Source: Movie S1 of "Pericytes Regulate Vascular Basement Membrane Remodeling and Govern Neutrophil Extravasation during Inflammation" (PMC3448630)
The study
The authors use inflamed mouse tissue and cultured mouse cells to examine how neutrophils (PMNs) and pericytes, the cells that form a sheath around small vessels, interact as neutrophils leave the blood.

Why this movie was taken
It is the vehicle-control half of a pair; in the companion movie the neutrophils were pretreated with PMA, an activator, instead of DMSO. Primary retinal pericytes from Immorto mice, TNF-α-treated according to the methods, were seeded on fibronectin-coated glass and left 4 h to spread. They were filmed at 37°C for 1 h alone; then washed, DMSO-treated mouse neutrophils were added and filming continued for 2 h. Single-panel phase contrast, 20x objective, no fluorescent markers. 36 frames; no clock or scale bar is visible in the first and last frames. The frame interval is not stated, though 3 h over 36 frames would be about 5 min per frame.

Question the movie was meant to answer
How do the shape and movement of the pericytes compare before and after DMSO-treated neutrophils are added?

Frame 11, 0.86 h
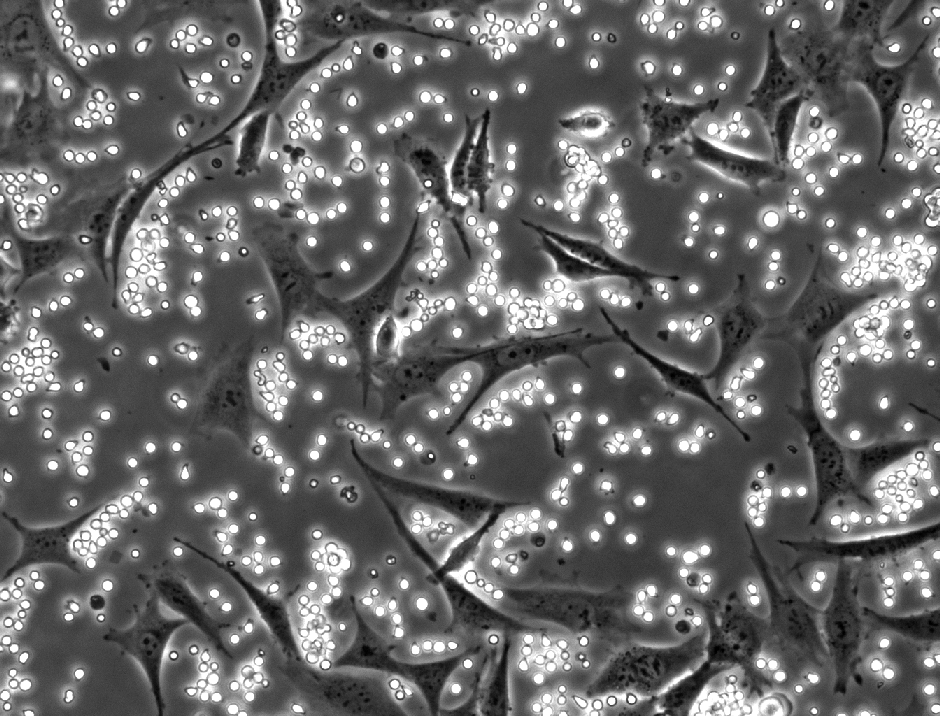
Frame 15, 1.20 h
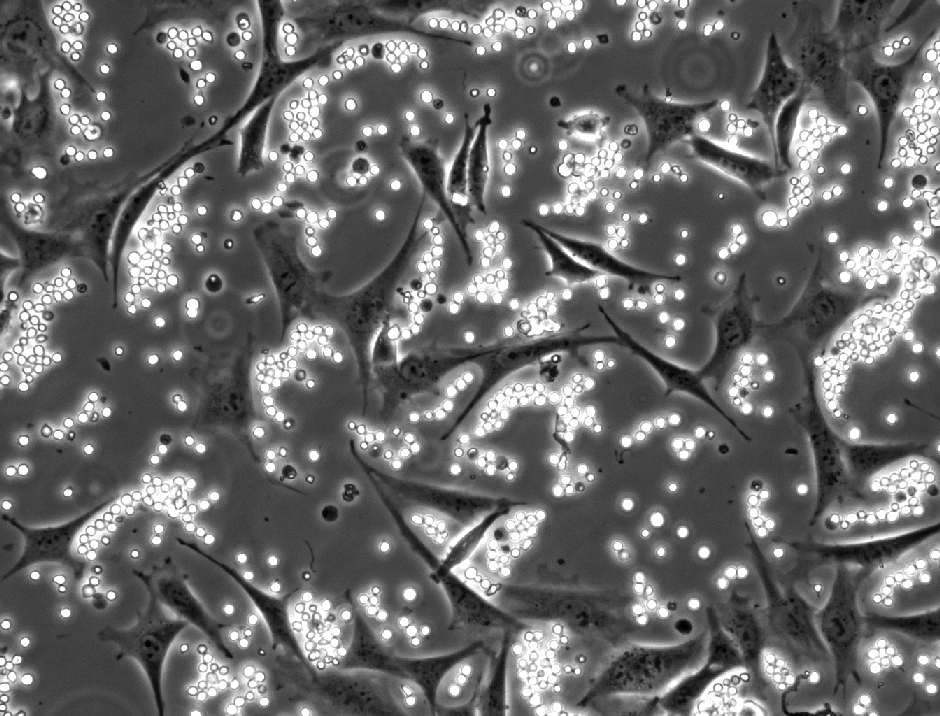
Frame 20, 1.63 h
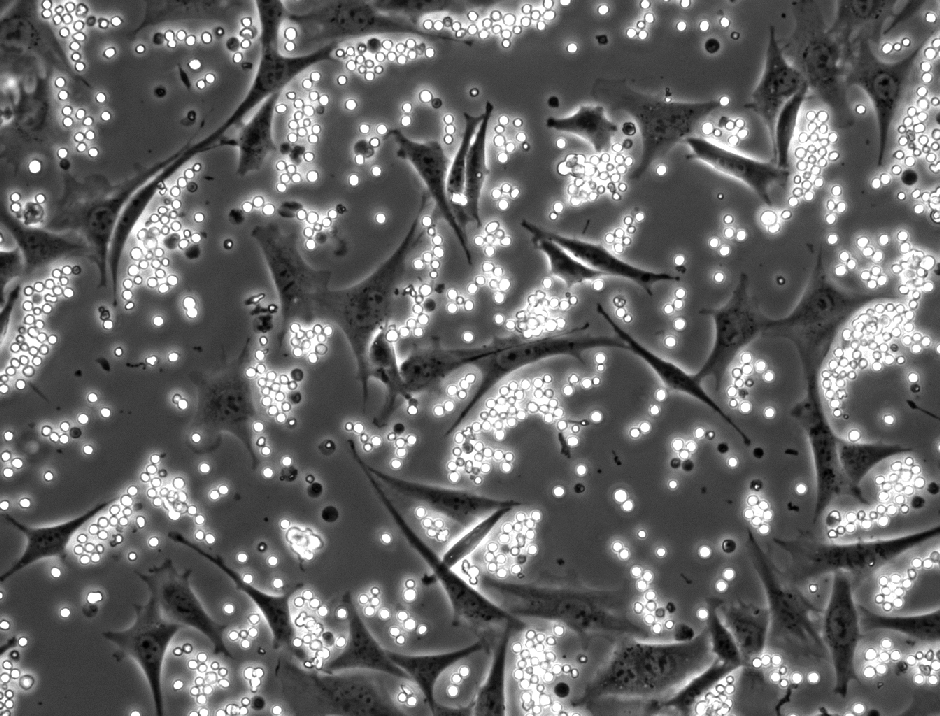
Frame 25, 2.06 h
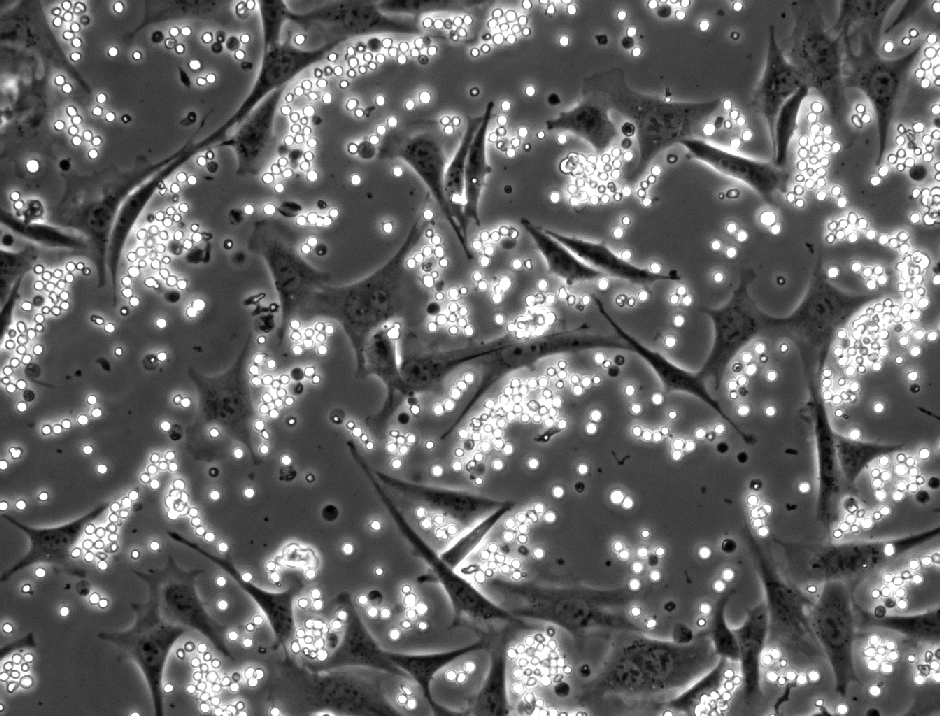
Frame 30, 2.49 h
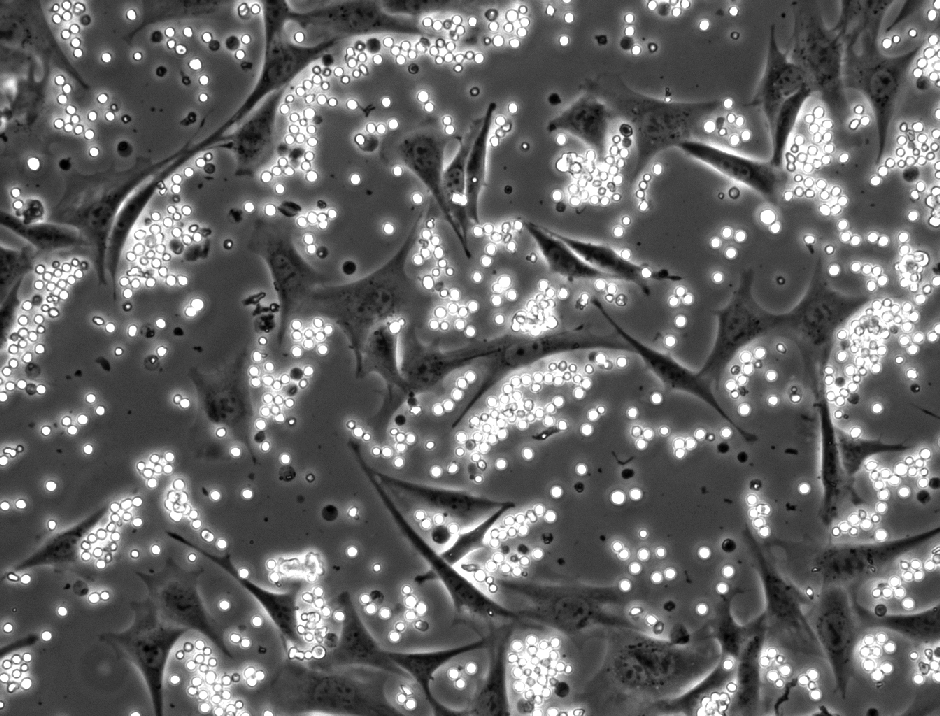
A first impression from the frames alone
Neutrophils fill the bays on one side of the pericytes and leave comparable bays on the other side nearly empty. Seen: dense neutrophil bands lie mainly against the same-facing side of many pericytes. Examples are the outer bay of the right-hand star, the underside of the long central cell, and the matching side of the upper-left spindle and of the long process in the lower centre. Bays facing the other way stay sparse, notably the smooth bay between the upper arms of the paired right-hand stars and the open area on the far side of the lower-centre process. The large bright lobed body also moved from the lower-right pericytes toward the lower-left ones (about 1.20-1.46 h), roughly the direction that would push loose cells against the occupied sides. Inference: directional drift (tilt, convection or residual flow from adding cells) plus pericytes acting as barriers explains this better than a soluble attractant or uniform adhesion, which should fill bays of either orientation. The notes proposed trapping but did not note the one-sidedness. It matters because apparent neutrophil-pericyte association could be partly mechanical.

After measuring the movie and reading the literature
Drifting neutrophils pile against one side of pericytes
Soon after neutrophils are added they collect on the lower-right side of 24 of 25 outlined pericytes and stay sparse on the upper-left side, and the paper's other movie shows the same direction in 20 of 25, most likely because loose cells are carried slowly across the dish and pericytes act as fences.

The decisive tests of cause (beads, a rotated dish) cannot be run on these files, so the pattern is shown and its cause inferred.

Neutrophils added to spread pericytes do not settle evenly around them. In Movie S1 they pack against edges facing the lower right of the image and leave upper-left-facing edges sparse. With the earlier phase halo masked out, cover was 0.49 against 0.13 at frame 15 and 0.41 against 0.13 at the end. This holds in 24 of 25 outlined masks, some of them touching cells; one mask is clearly reversed. It holds at every degree of enclosure and beat all 500 random shifts of the neutrophil map. The first reader's observation is right.

The halo needed care, because it is stronger at the lower right before any neutrophil arrives. Masking it removes the signal in frame 9 and keeps the later effect.

The bias appears with the first neutrophils, is near full size two frames later, then changes little. Sheltered sides fall below open-field density, as when moving cells are stopped on one side of a fence. Most settled neutrophils stay put. Among those that relocate in frames 10-18, 723 of 1217 steps go toward the upper left, in 8 of 8 frame pairs, with no net movement across that axis; cells far from pericytes do the same (256 of 450). The lobed body also moved that way.

Movie S2 has the same direction of bias, in 20 of 25 masks. Its drift is weaker: 155 of 266 steps overall, and not significant away from pericytes. Other results do not fit neatly: sparse debris in frames 10-13 moved, not significantly, the other way; S1 open-field drift is not significant in frames 10-13 alone; the frame 10 bias points right rather than lower right.

Pericyte polarity or an attractant would not be expected to follow the camera axes in two recordings. I infer passive drift with pericytes as barriers, about 80% likely. Tilt, convection on the heated stage and pipetting flow remain unseparated, and adhesion may hold cells once they arrive.

The paper uses the movies for pericyte shape and movement; Figure 4A and B show the clusters without comment. Figures 6, 8, 10, S3 and S4 do not address sidedness. Uneven settling by flow and dish shape is known. What is left is an ordinary handling effect and a caution: in these two movies, closeness to a pericyte is not by itself evidence of attraction. The paper's PMA-versus-DMSO conclusion is not tested here; both movies share the bias, though neutrophil cover is about twice as high with DMSO.

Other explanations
1. Phase halo mistaken for neutrophils: has the right direction, but masking it leaves the effect and round cells are visible. Under 3%.
2. Shared pericyte polarity or a local attractant: about 7%. Needs most pericytes in two recordings to agree with the camera axes. Pericytes moved only about 2 px before addition, weakly upward at about 2 standard errors in both movies (stage drift may contribute). Open-field drift in S1 also fits cells moving before reaching a pericyte.
3. Selective adhesion: may retain cells (isolated ones are mostly still; the Fig. 10 legend states strong adhesion of PMA-activated neutrophils) but cannot alone choose one direction. About 5% as main cause.
4. Chance layout of bays: random shifts and terciles argue against. Under 3%.
5. One-off residual flow from adding cells is a version of the best explanation, not a rival; the early plateau favours it, the continued S1 drift in frames 18-36 (663/1221) weakens it.

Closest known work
Nearest: PMC7983807 (opened in passages), dish warpage and one-way meniscus convection move settling cells; same physics, but dish scale and no adherent obstacles. PMC6237340 (opened in passages), uneven seeding from flow, convection and vessel movement; same class of cause, well scale. PMC6706139 (opened in passages), suspension cells float through the field in live imaging; same nuisance, one cell type. PMC3608600 (opened in passages), human neutrophils bind pericyte monolayers poorly (7.1% against 54.6% on endothelium); compatible with weak specific adhesion, but confluent layers and no orientation. What remains beyond these: only the one-sided pattern at single pericytes. Searches for it returned mostly irrelevant papers, so its absence from print is not established.

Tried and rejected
Spot counts undercount packed clusters, so area cover was used. Mutual-nearest-neighbour tracking gave zero medians because most cells are static, and all-pairs displacement of relocating cells was not significant in most S1 intervals; one-to-one matching then found the drift and was checked with pre-neutrophil frames, the perpendicular axis, open-field cells and an injected drift. The injection (12 px in 30% of cells, plus random movers) was recovered as a 7.3±0.7 px mean in S1 and 7.8±1.2 in S2: direction correct, size diluted. Dark-object tracking is too sparse and mixed in sign to carry weight. New pericyte spreading by side is confounded by halo and neutrophil masking (S1 LR 0.171, UL 0.094, with more lost there too).

